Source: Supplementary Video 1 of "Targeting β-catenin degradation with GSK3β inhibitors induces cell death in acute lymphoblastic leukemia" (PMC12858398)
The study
The authors examine how β-catenin protein levels are controlled in B cell acute lymphoblastic leukemia (B-ALL), and how β-catenin relates to MYC, using mouse genetic models, human cell lines and patient-derived cells.

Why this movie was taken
To follow two proteins in the same living cells during drug treatment. The cells are mouse pre-B cells from dual-reporter knock-in mice, transformed with BCR-ABL1 to give a B-ALL line. Green is an eGFP-Myc fusion; red is a false colour for an mTurquoise-β-catenin fusion. The cells are treated with LY2090314, a small-molecule inhibitor of the kinase GSK3β (10 nM in the matching figure; the dose is not restated for the movie). They sit on poly(L-lysine)-coated glass to limit movement and are imaged on a spinning disk confocal with a 40x oil objective, one frame every 20 min. The view is one merged-colour field, with no untreated panel. The printed clock runs from 0 to 21 hours. No scale bar is visible in the frames supplied.

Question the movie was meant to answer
Do the Myc and β-catenin reporter signals change in these cells during treatment, and if so when and how?

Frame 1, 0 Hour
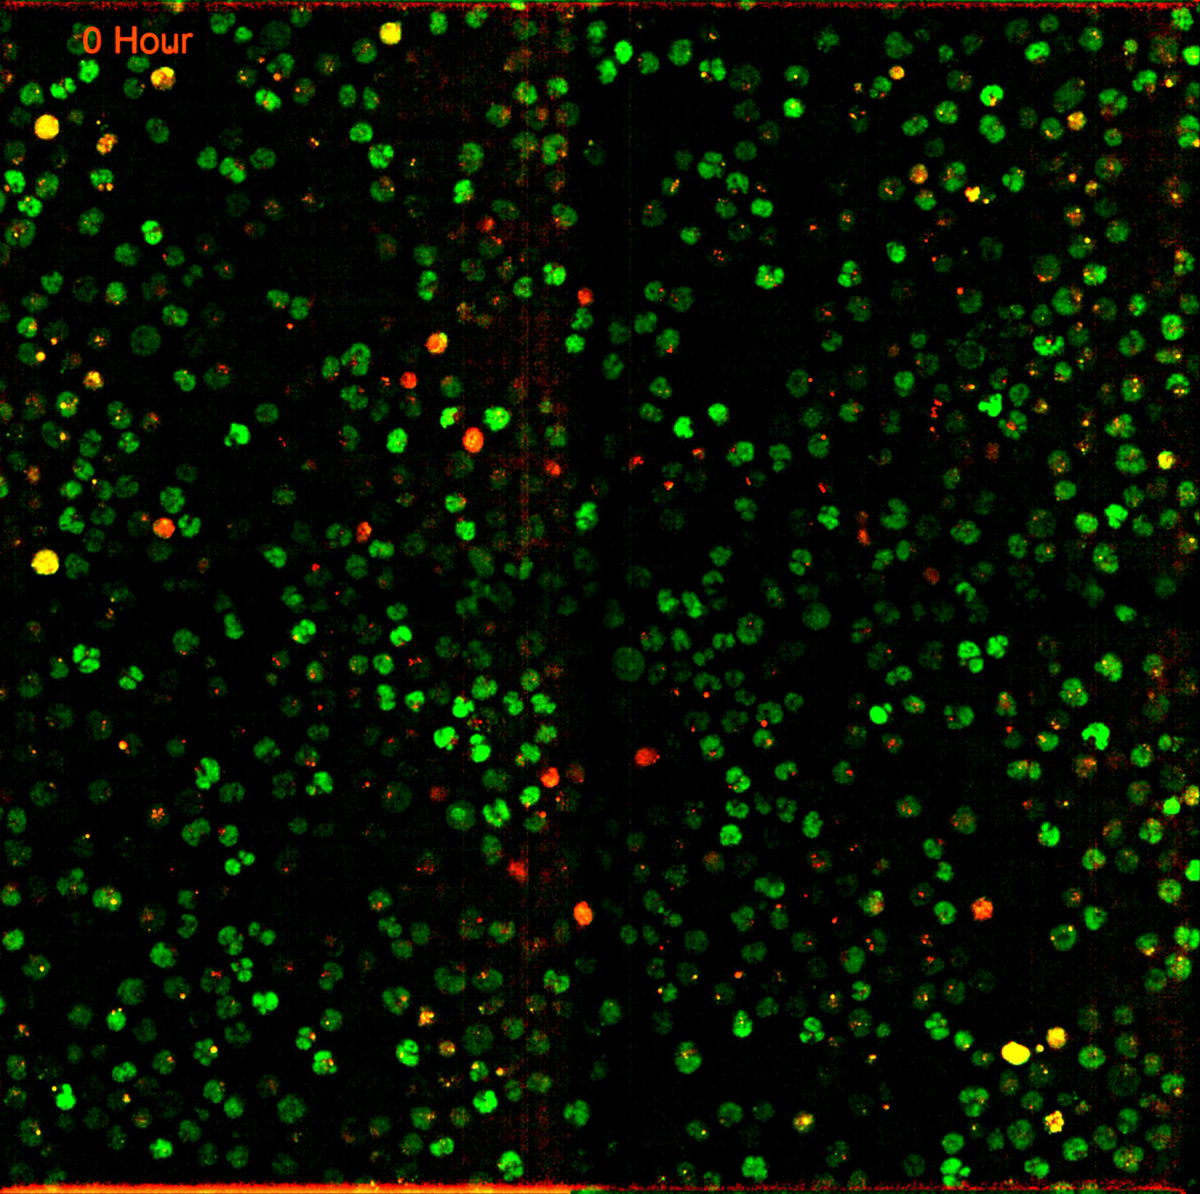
These are BCR-ABL1-transformed mouse pre-B leukemia cells, in which the oncogenic kinase sustains growth signalling and MYC drives the biosynthesis needed to proliferate. Both reporters are fused to the proteins themselves, so their signals follow protein abundance, the balance of synthesis and destruction, rather than promoter activity alone. In other cells, GSK3β works within the APC–Axin complex to phosphorylate β-catenin, marking it for ubiquitination and proteasomal breakdown. GSK3β also phosphorylates Myc at T58, which promotes its degradation through FBXW7. LY2090314 should therefore let β-catenin accumulate, while Myc could rise through direct stabilization or fall if β-catenin or another GSK3β target represses it.

At the start, the population is in a Myc-high, β-catenin-low state. Most cells carry eGFP-Myc in rounded or deeply indented nuclei, with darker patches inside that are probably nucleoli. Its level varies widely between neighbours, as expected of a short-lived protein in unsynchronized cells. mTurquoise-β-catenin is mostly faint, limited to small puncta in or beside cells, consistent with active turnover. The few cells filled with β-catenin signal, or very bright in both channels, are probably dying and autofluorescent, so they are weak evidence for real accumulation.

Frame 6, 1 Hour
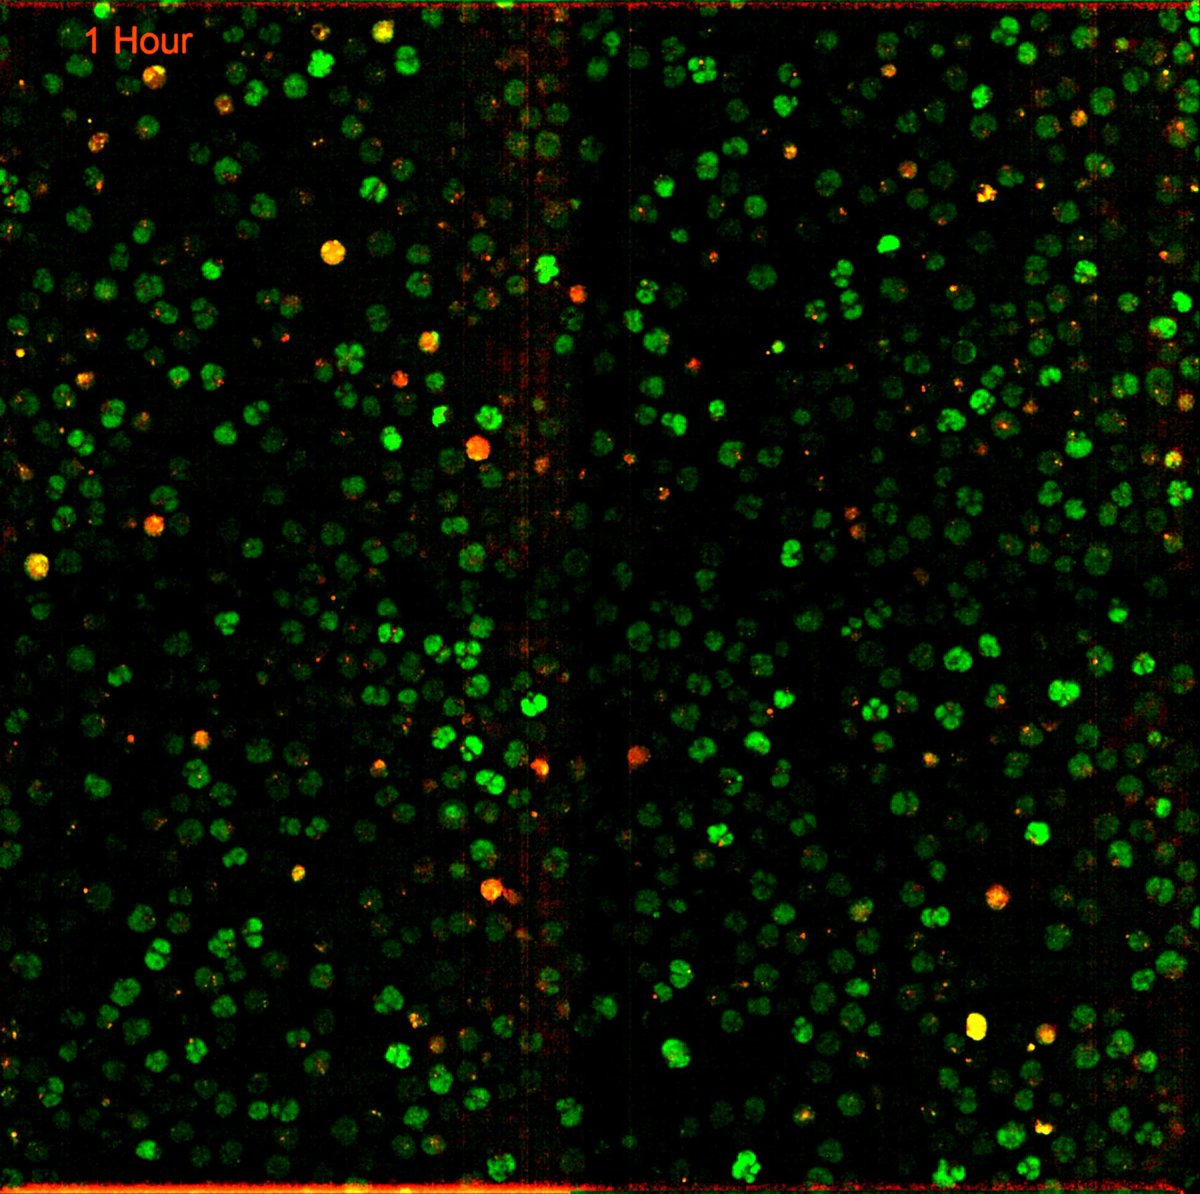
The leukemia cells dip in Myc during the first hour of GSK3β inhibition, then start to regain it, without yet gaining β-catenin. The strongly eGFP-Myc-positive minority falls to fewer than half its starting number by the end of the first hour, and by this frame it is already growing again. Because Myc's half-life is typically well under an hour, a brief drop in synthesis could show this fast. However, β-catenin puncta and the inert bodies that fill both channels dim over the same minutes while the field settles, so focus or early bleaching explains part of the dip.

The lack of a β-catenin rise does not mean the drug has failed. Stopping phosphorylation spares newly made protein, so accumulation can proceed only as fast as synthesis, and diffuse protein may remain below detection for some time. The start of the Myc recovery could be direct stabilization, but it is too small to interpret yet. Several cells strongly positive for β-catenin or both channels simply persist, which argues that they are not drug responders.

The cells are cycling: at least one rounds up, spreads its Myc through the cell and leaves two daughter nuclei within this first hour.

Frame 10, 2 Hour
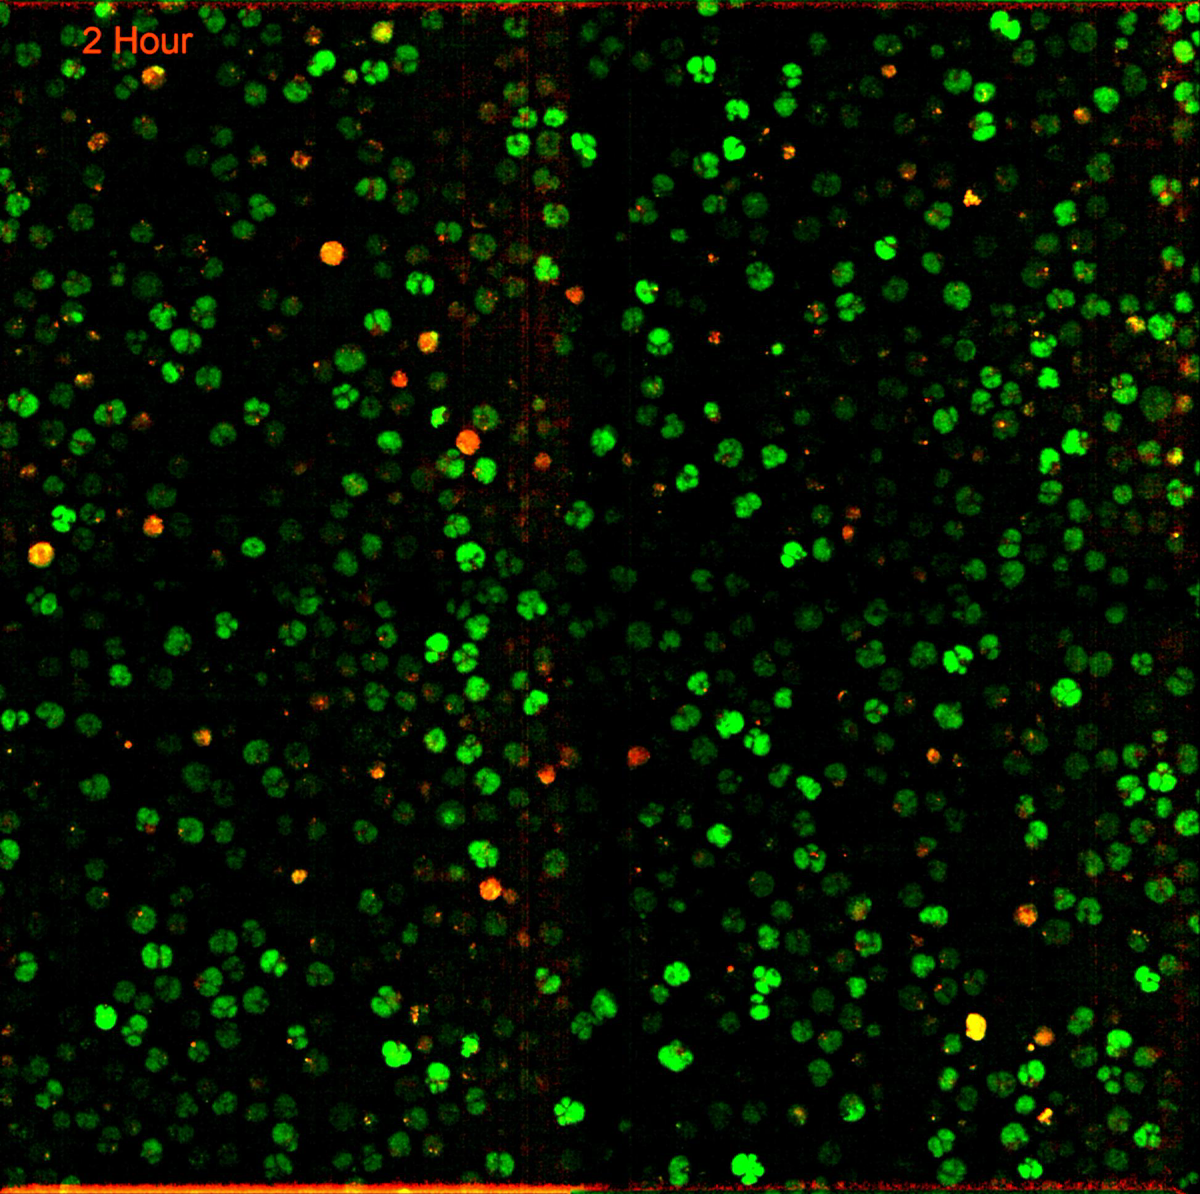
The leukemia cells are now raising Myc, with no matching rise in β-catenin. Over this hour more nuclei become strongly eGFP-Myc-positive, in steps that continue to the end of the interval, while many neighbours stay dim. The rise extends the recovery seen at 1 hour and brings the field average back to about its starting level, so it is not yet a clear gain over the untreated state.

The timing fits loss of GSK3β phosphorylation at Myc T58: escape from FBXW7 would let newly made Myc accumulate within an hour or two. The unevenness probably reflects differences in Myc synthesis or cell-cycle stage. Recovery from plating, or a focus change that favours the nuclei, could also contribute, and there are no untreated cells to exclude these.

mTurquoise-β-catenin remains confined mainly to puncta and the same few filled cells. Those inert cells do not brighten in the Myc channel, so a general gain in signal is unlikely. At this stage Myc shows no sign of being repressed by β-catenin.

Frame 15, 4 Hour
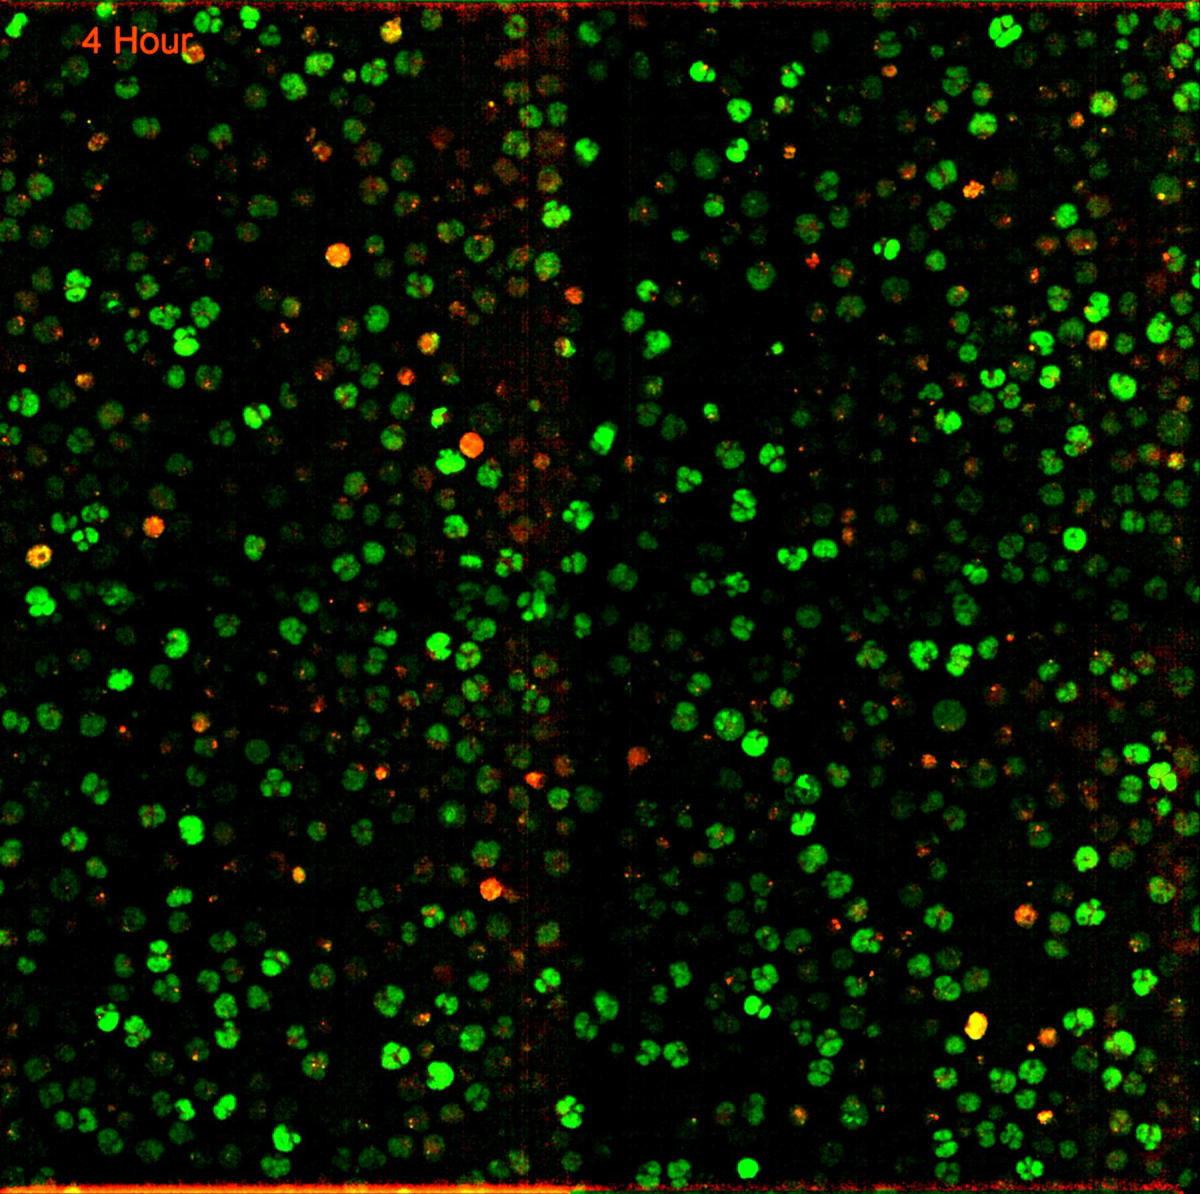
The leukemia cells reach their Myc peak and begin to accumulate β-catenin before Myc starts to fall. eGFP-Myc keeps rising to a maximum at about 3 to 4 hours, roughly 15% above the starting field average, then slips only slightly by this frame. The gain sits in a bright minority, while the median cell stays below its starting level. Direct stabilization in cells still making Myc would fit this.

Faint mTurquoise-β-catenin now fills the bodies of more cells, instead of only puncta, and builds steadily through the interval. Such a gradual gain fits blocked degradation with continuing synthesis. It is clearest along the bands of raised background, so its extent elsewhere is uncertain. Repression of Myc by β-catenin is possible, but with Myc just past its peak it is too early to infer.

The cells are still cycling: one Myc-bright cell in the lower part of the field rounds up, its Myc spreads through the cell as expected after nuclear-envelope breakdown, and two daughter nuclei follow. Another becomes large and diffuse by 4 hours, probably entering mitosis, so dimming in individual cells can reflect dilution rather than Myc loss. Not every bright cell is healthy, though: one near the field centre that had compacted at 2 hours now swells.

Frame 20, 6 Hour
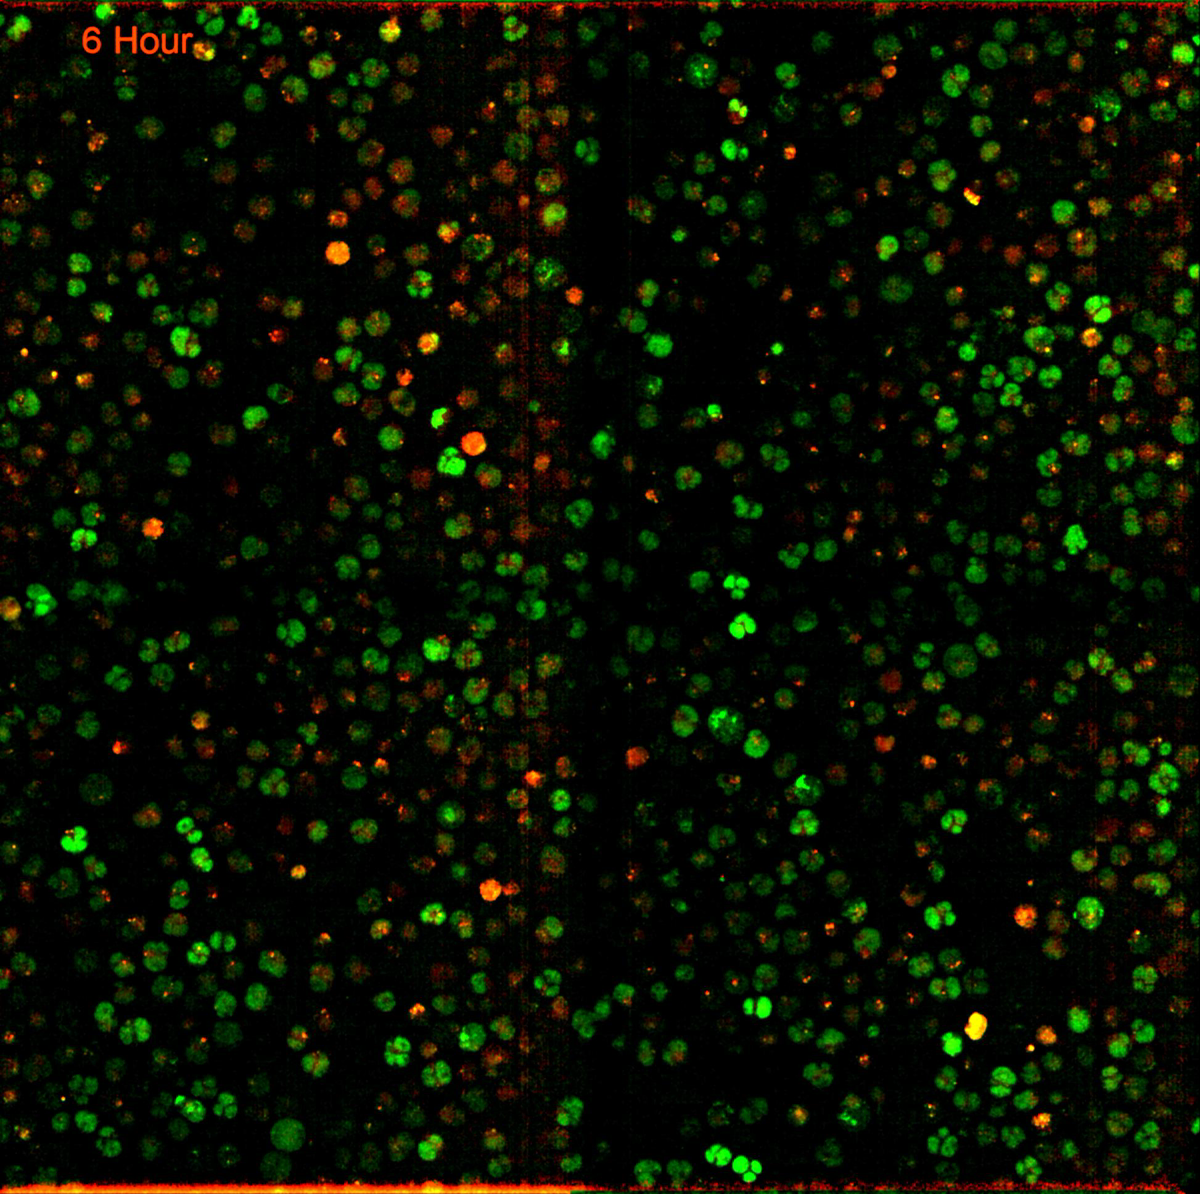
The leukemia cells are shifting from Myc-high towards β-catenin-positive as GSK3β inhibition continues. Diffuse mTurquoise-β-catenin builds through the interval, mostly in its second half, and now fills many cell bodies well away from the bands of raised background. This strengthens the case for real stabilization, although the bands still exaggerate it locally.

Over the same period eGFP-Myc fades in many nuclei and fewer very bright ones remain. Any direct stabilization of Myc is now being outweighed, probably by reduced synthesis. β-catenin-dependent repression fits this order, but the overlap is correlation only; bleaching, or another GSK3β target, could also lower Myc. Many cells carry both signals, so the two proteins are not mutually exclusive; existing Myc may simply still be decaying.

Division continues: Myc-bright cells round up, spread their Myc, and yield bright daughter pairs, so the population is not yet arrested. Other Myc-bright cells take a different path: near the field centre, two that were compact and very bright one to two hours earlier have swollen into large bodies with clumped, speckled signal and no longer move. They are probably injured or dying, so their retained signal need not be active Myc.

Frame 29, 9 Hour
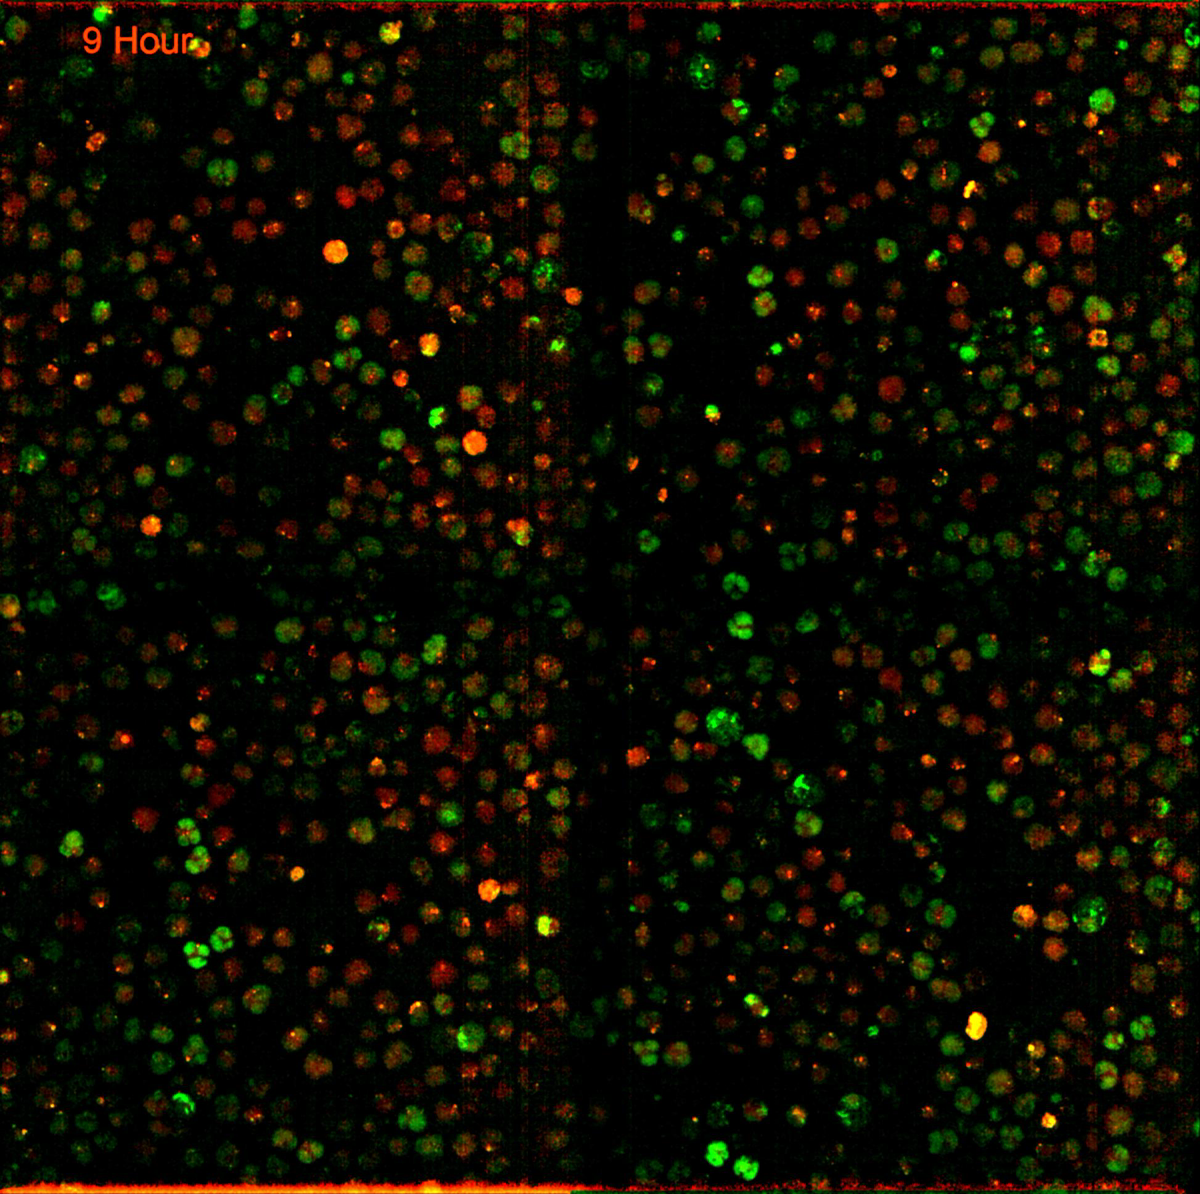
The leukemia population crosses over in this interval, with β-catenin becoming the stronger displayed signal in about two thirds of cells, up from about four in ten at 6 hours. Both changes run together: diffuse mTurquoise-β-catenin climbs steadily, as expected if synthesis continues without GSK3β-driven destruction, while the strongly eGFP-Myc-positive cells fall to about a third of their 6-hour number. The signals move in opposite directions, so a shared focus loss cannot explain both. Inert bodies filled in both channels hold a nearly constant signal, so a general loss of detection is also unlikely, although eGFP could bleach differently.

Because Myc is short-lived, sustained loss probably means its synthesis has dropped enough to outweigh any stabilization. Accumulated β-catenin repressing Myc transcription is a good candidate, but other GSK3β targets remain possible. Many cells still carry both proteins, and some remain Myc-high, so the switch is graded and unsynchronized.

Lower Myc has not stopped division. At least four Myc-positive cells round up, spread their Myc and split, some soon after 6 hours and one late in the interval, and daughters of one soon carry β-catenin as well. Several enlarged, speckled cells persist without dividing, and are probably stressed or dying.

